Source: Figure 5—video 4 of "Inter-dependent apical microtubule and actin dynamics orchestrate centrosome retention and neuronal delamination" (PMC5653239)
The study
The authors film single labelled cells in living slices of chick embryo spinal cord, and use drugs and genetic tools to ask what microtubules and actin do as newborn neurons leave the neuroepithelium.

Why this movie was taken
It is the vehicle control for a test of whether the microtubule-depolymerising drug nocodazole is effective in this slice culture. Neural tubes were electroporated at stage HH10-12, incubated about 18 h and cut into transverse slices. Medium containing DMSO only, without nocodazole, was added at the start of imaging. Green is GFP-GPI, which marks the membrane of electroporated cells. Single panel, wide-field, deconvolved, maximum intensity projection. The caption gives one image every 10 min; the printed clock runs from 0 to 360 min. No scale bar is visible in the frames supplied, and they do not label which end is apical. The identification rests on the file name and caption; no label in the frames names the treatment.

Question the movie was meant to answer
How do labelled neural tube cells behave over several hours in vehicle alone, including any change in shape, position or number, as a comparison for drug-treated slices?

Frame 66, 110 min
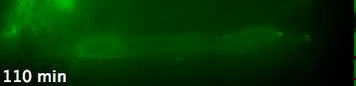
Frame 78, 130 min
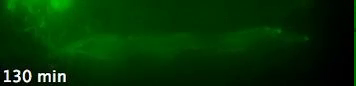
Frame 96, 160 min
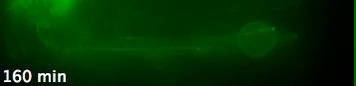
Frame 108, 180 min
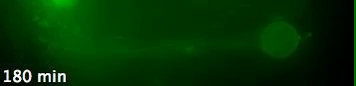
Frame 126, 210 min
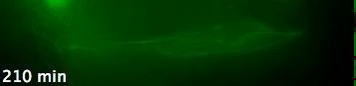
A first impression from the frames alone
Cell is already spherical in mid-wall and crosses the wall as a sphere. Seen: the basal-side body is a stretched spindle at 140 min, a sharply outlined sphere in mid-wall at 150 min, near the apical side at 160 min and beyond the inner tip at 170 min. It moved about two of its own diameters in one 10 min interval while round. Knowledge: neuroepithelial rounding is usually described as completed at or near the apical surface, with the migrating body more elongated. Inference: mitotic rounding began far from the surface, so cortical stiffening and fast transport overlapped in time. That constrains the motor: a round, probably stiff body must be pushed or pulled through crowded tissue. A swollen G2 nucleus in an otherwise interphase cell would look similar.

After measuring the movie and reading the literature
One cell seen round midway across neural tube
In one vehicle-treated chick spinal cord slice, one of three cells that rounded up was already nearly ball-shaped about 43 micrometres from the inner surface, and a ball of the same size, probably the same cell, was about 31 micrometres closer in the next image 10 minutes later; its shape in between was not filmed.

The decisive tests cannot be made here: there is no chromatin marker, nothing was imaged between 150 and 160 min, and only a maximum projection exists. The claim is therefore about one cell at two moments.

Progenitors of the neural tube divide at its inner (apical) surface. Vertebrate cells are usually said to move there in G2 and round up afterwards. In this vehicle-control slice, one of three division-like events looks different. At 150 min a sharply outlined body sits about 43 µm from the apical line, more than half-way out. It measures about 35 by 40 px (11 by 13 µm), and the body at 160 min 36 by 40 px. It is near-round, with a basal cap and tapers; two of five measured rows gave 32 and 52 px, and a looser fit gave an aspect of 1.28. Ten minutes later a body of that size is about 31 µm nearer the apex. It then slows, reaches the surface and cleaves at 190 min. Landmark motion was 1 px at one tip and 11 px in the opposite direction at the other, against 99 px.

I read this as one cell in early mitotic rounding (about 65%). Equal size, one-for-one replacement, the trailing process and a cleft 40 min later support it. Several things count against it: the step is about three times a published mouse maximum if that unit is per hour, which makes a swap of cells less unlikely; raw brightness differs between the two images; and the disc is filled without a rim, so a swollen labelled nucleus remains possible. Whether it stayed round, was stiff, or was pushed or pulled is untested.

Repeats do not help. Neither of the other two events in this movie shows it clearly. In the drug movies 0 of 2 cells followed were round before nearing the apex, and three further movies showed no division in the frames viewed.

The source paper uses this movie as a mitotic-progression control. Its figure omits 2h30 and 2h40, the two images that matter.

The nearest paper opened, on chick neural tube, cites mitosis starting slightly before arrival, near the apical pole; the original could not be opened. Movement coincident with rounding is stated for fly and sea anemone. What is left as new is one chick cell seen round farther out, at mid-wall. It merits a faster film with a chromatin marker and supports no mechanism.

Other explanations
1. The 150 and 160 min bodies are different cells (about 18%). For: crowded projection, 31 µm step, different raw brightness (80.8 and 67.7). Against: one-for-one replacement, equal size, similar brightness above background, trailing process. Exit from the z-stack cannot be excluded.
2. Late-G2 soma or swollen nucleus, not yet mitotic (about 15%). For: the figure header lists pCIG-Neurog2, a green nuclear label, and the disc is filled without a rim. Against: same size as the later surface sphere, and no separate nucleus visible inside. Not decidable without chromatin.
3. Round when sampled but elongated in transit: compatible with the best explanation and not excluded. Cap and tapers, and the cone or oval in the drug movies, favour deformation.
4. Drift, focus or splice artefact (about 2%): landmarks moved 1 px (inner tip) and 11 px the other way (outer tip), against 99 px.
5. Origin unresolved: the 130 min body at x about 100 or about 165. If the latter, it rounded nearly in place.

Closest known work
Nearest opened: PMC10609122, vinculin in chick neural tube (passages read). It cites Spear & Erickson 2012 that mitosis starts 'slightly earlier at the proximity of the apical pole', when the internalised centrosome reaches the nucleus. Same: mitotic entry before arrival, in chick. Left as new: a near-round body about 43 µm away, mid-wall, in one cell.
- PMC7342018, Kirkland 2020 (passages read): fly wing disc and Nematostella move nuclei coincident with mitotic rounding; vertebrate neuroepithelia in G2, before rounding. Same: movement with rounding. Differs: species, and its data have markers and many cells.
- PMC11659106, mouse telencephalon (passages read): about 42 µm apical travel in about 96 min at E11; maximum 10 min speed 61 (printed µm/min; its distances and times imply µm/h). The step here is about 186 µm/h.
- PMC2791877, Norden 2009 (passages read): rapid directed apical movement before mitosis in zebrafish retina; no shape timing in the passages read.
- PMC10570144 (passages read): rapid G2 ascent; rounded body placed apically.
- PMC3935435, Spear & Erickson 2012 (chick, two-step apical movement): not opened, not in the open collection. It may already describe this.

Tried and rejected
Frame splice or repeats: regular 6-frame holds only. Drift: 1 px (inner tip) and 11 px inward (outer tip, possibly masked by the arriving body), too small and not in the direction of motion. Whole-field circle search: missed the 150 min body, so replaced by local edge measurement. An earlier version of that search gave no output. Ellipse fits of the 220-250 min body: unstable, not used. Kymograph: too crowded for identity. Drug movies as repeats: cone or oval until near the apex. Spear & Erickson paper and review: not in the open collection (a wrong id was tried).

